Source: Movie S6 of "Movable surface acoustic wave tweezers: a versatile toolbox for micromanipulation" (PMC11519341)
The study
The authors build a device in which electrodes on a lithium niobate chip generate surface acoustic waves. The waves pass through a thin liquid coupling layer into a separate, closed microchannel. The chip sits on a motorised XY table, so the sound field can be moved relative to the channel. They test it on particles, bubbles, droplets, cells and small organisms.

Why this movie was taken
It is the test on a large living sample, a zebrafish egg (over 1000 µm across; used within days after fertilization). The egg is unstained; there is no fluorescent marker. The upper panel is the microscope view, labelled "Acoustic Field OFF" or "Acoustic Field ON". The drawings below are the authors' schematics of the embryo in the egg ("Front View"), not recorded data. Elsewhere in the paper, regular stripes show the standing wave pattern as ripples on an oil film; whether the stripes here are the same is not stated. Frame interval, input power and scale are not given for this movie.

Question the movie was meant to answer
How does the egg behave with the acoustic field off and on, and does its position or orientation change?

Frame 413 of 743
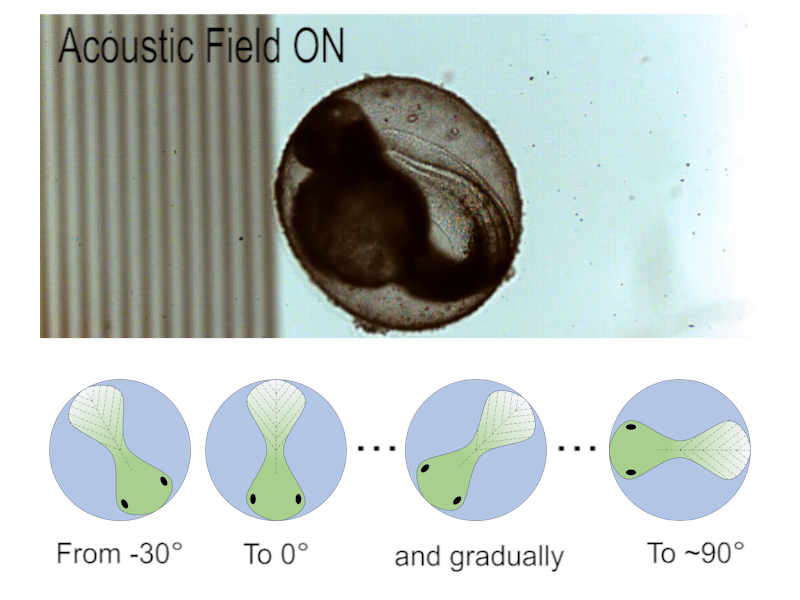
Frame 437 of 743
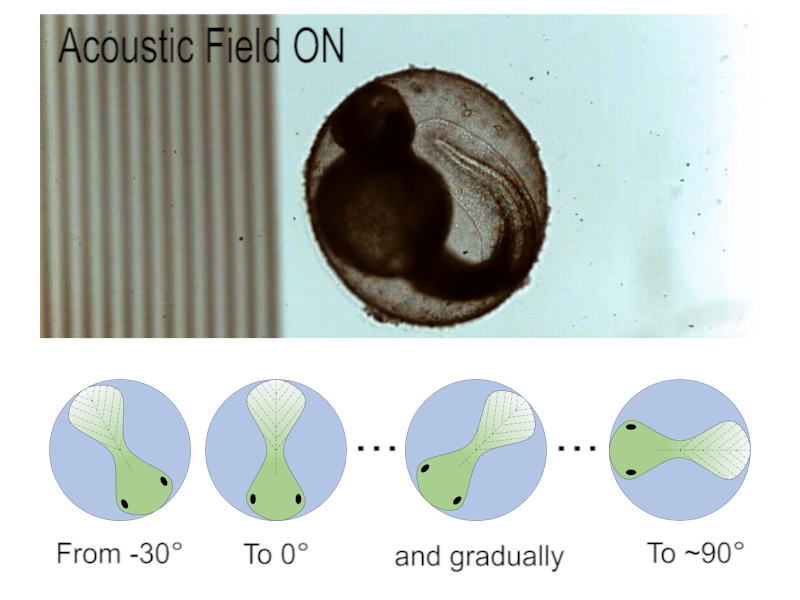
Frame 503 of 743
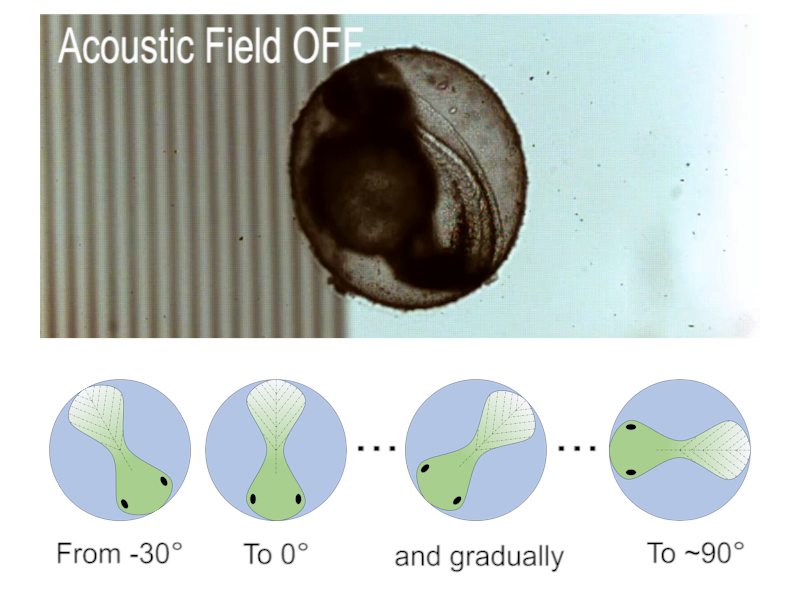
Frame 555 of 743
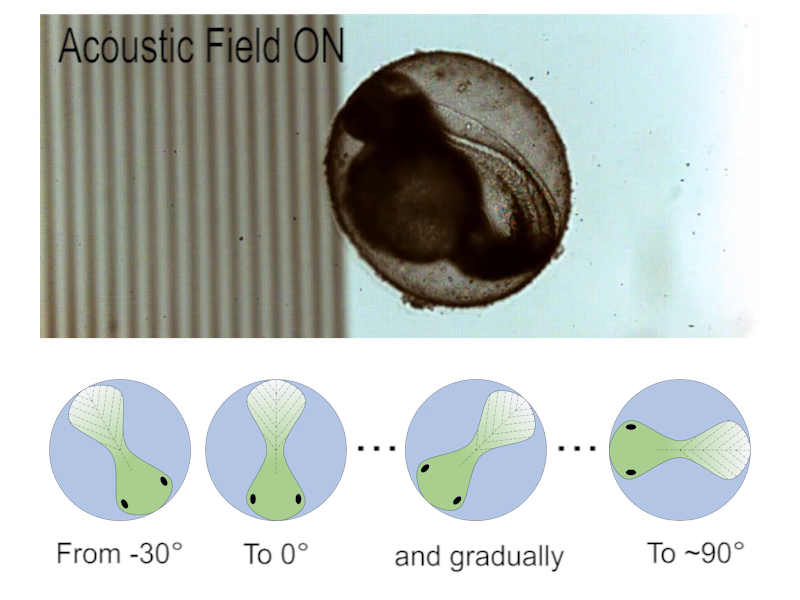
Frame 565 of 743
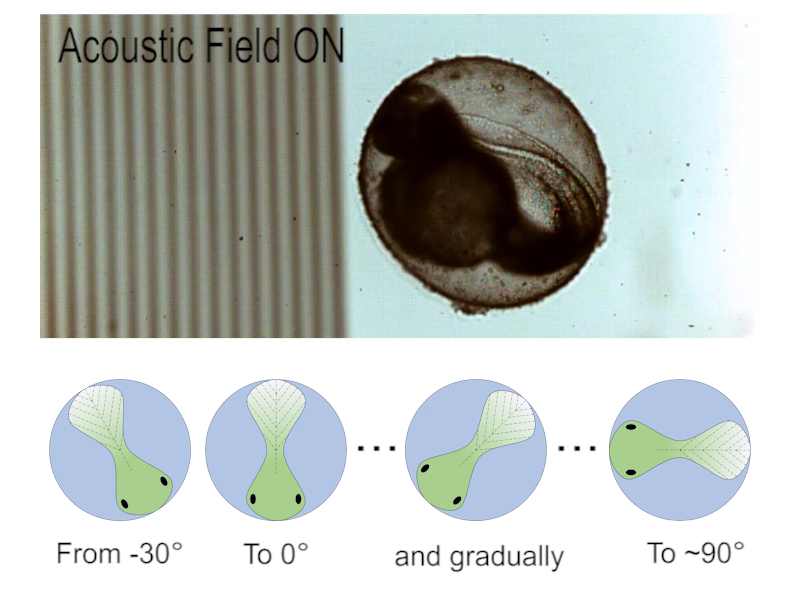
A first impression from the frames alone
The same roll change costs very different travel: pushes slide the egg, the recoil mostly rolls it. The embryo has nearly the same roll pose at 392 and 528 (tail close against the yolk), and again at 470-489 and 606 (wide window, tail tip free beside the head). The egg reaches the open pose after about one-third of a diameter in the first push, but needs nearly 0.6 of a diameter in the second. The recoil at 489-528 undoes a similar roll in only about one-fifth of a diameter. The push therefore seems to combine rolling with sliding, while the recoil is close to pure rolling. Each ON/OFF cycle would then gain position while orientation largely resets. This locates the slip behind the summary's mismatch between travel and rotation, and suggests that position and orientation are not controlled independently.

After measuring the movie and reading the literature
A pushed fish egg slides; recoiling, it rolls
In one zebrafish egg pushed by sound, forward pushes moved it farther than its turning explains, so it partly slid, whereas on the way back it turned about as much as a ball rolling without slipping.

First, what is missing. This is one egg, with no side view, power log or time base. The egg figure in the supplement (S8) could not be opened. One early forward stretch, poorly tracked, speaks against the claim.

A zebrafish egg is pushed along a glass floor by sound, comes back, and is pushed again. The reader saw that the same change in roll cost very different distances.

The measurement bears this out. I fitted the outline, tracked shell and embryo points, and solved for 3D rotation. Push 1 moved the egg 0.35 diameters and rolled it 26 deg, where no-slip rolling would give 40. Push 2: 0.55 diameters, 24 deg, against 63. The recoil: 0.20 diameters, 26 deg, against 23. The ratios are 0.64, 0.39 and 1.12. Over these frames all 19 forward windows fall below all 6 backward ones. Simulated no-slip motion came back as no-slip. The matched poses agree in roll to a few degrees but differ by 13-14 deg in heading.

Across the movie, 4 of 4 backward legs are close to no-slip and 4 of 5 forward legs are well below it. The exception, 117-131, gives about 1.2 from 9-31 tracks. Both resolved pushes begin almost as rolling and then slide. Speed alone does not set the slip, since the fast recoil shows none.

The wider inference is only partly right. Roll reset in 1 of 2 cycles; the other kept about 29 deg. The movie as a whole ratchets forward. Whether position and orientation can be set independently was not tested.

Why the egg returns is open. In the main recoil 2 of 2 far specks travelled back with it while floor specks stayed still, which suggests returning liquid. But in the recoil at 311-391 three specks went the other way, in the first recoil none clearly followed, and in the slow drift one stayed put. Self-righting by weight is not excluded, although resting tilts differ by 30 deg. The recoil also starts before the label says OFF, as the transducer edge slides under the egg.

The supplement describes an open water film on glass, travelling waves, friction turning the egg, and higher power pushing it away. Mixing of pushing and turning is thus acknowledged; slip and recoil are not mentioned in what I read. Slip of bodies rolling near walls is well known. What is left as new is a measured forward-backward difference in one egg: modest, and useful mainly to those turning eggs by pulses.

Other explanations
1. Bottom-heavy egg rights itself. For: 393 and 529 share a resting tilt within 4 deg; a torque-driven return would roll; some specks do not follow the egg. Against: rest tilts at 247 and 391 differ by 30 deg, so there is no single upright pose. About 30%, possibly combined with return flow.
2. Apparent slip is a pose error. Against: subsamples, synthetic control, matched crops. For: local and all-frame fits differ by 14% on push 1. Under 5% as a full explanation.
3. Embryo turning inside the chorion. Against: inner and outer points rotate together (not fully independent). Under 10%.
4. Slip set by speed alone. Against: recoil at 2.9 px/frame has ratio 1.13, late push 2 at 0.5 px/frame has 0.49. Under 10%.
5. Streaming torque opposes the roll during the push. Fits the near-stall at 549-555. Not separable here; about 35% as a contributor.
6. Different input power explains 0.64 vs 0.39. Per-step power is not given. Cannot tell.

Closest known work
PMC11519341 (source, opened, read by passages plus supplement section 5): same experiment, qualitative trade-off between pushing and rotating by power; no recoil or ratio in what I read.
PMC10121164 (opened, passages), nearest outside paper: magnetically rotated soft rollers; traction U/(omega R), rigid rollers slip by lubrication, values up to 0.85. Same quantity. Different: torque drives and spin exceeds travel; here a push makes travel exceed spin.
PMC7892888 (opened, passages): zebrafish larvae spun by SAW vortex streaming without contact; no rolling on a floor in the passages read.
PMC10944478 (abstract only): ultrasound reorientation of levitated larvae. PMC9586970 (abstract only): surface rollers lose efficiency in confinement.
Left as new: measured forward and backward ratios for one acoustically pushed egg.

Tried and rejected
Free ellipse fit fails after 605 (egg clipped); replaced by a fixed-axis fit checked at 601 and 605. All-frame fit unreliable across 489, so recoil values come from the 377-607 fit with unfiltered centres. Lab-frame spot percentiles too sparse. Speck list includes spots near the chorion rim (about 139 px), not used. Frame 175 has a bad ellipse fit, so the egg displacements near -40 px listed for 133-175 and 137-175 in a check are wrong and not used. Frames before about 131 have too few tracks for reliable roll; their contrary ratio is reported, not dropped. Not run: side view, separate inner and outer 3D fits, per-step power, other eggs.

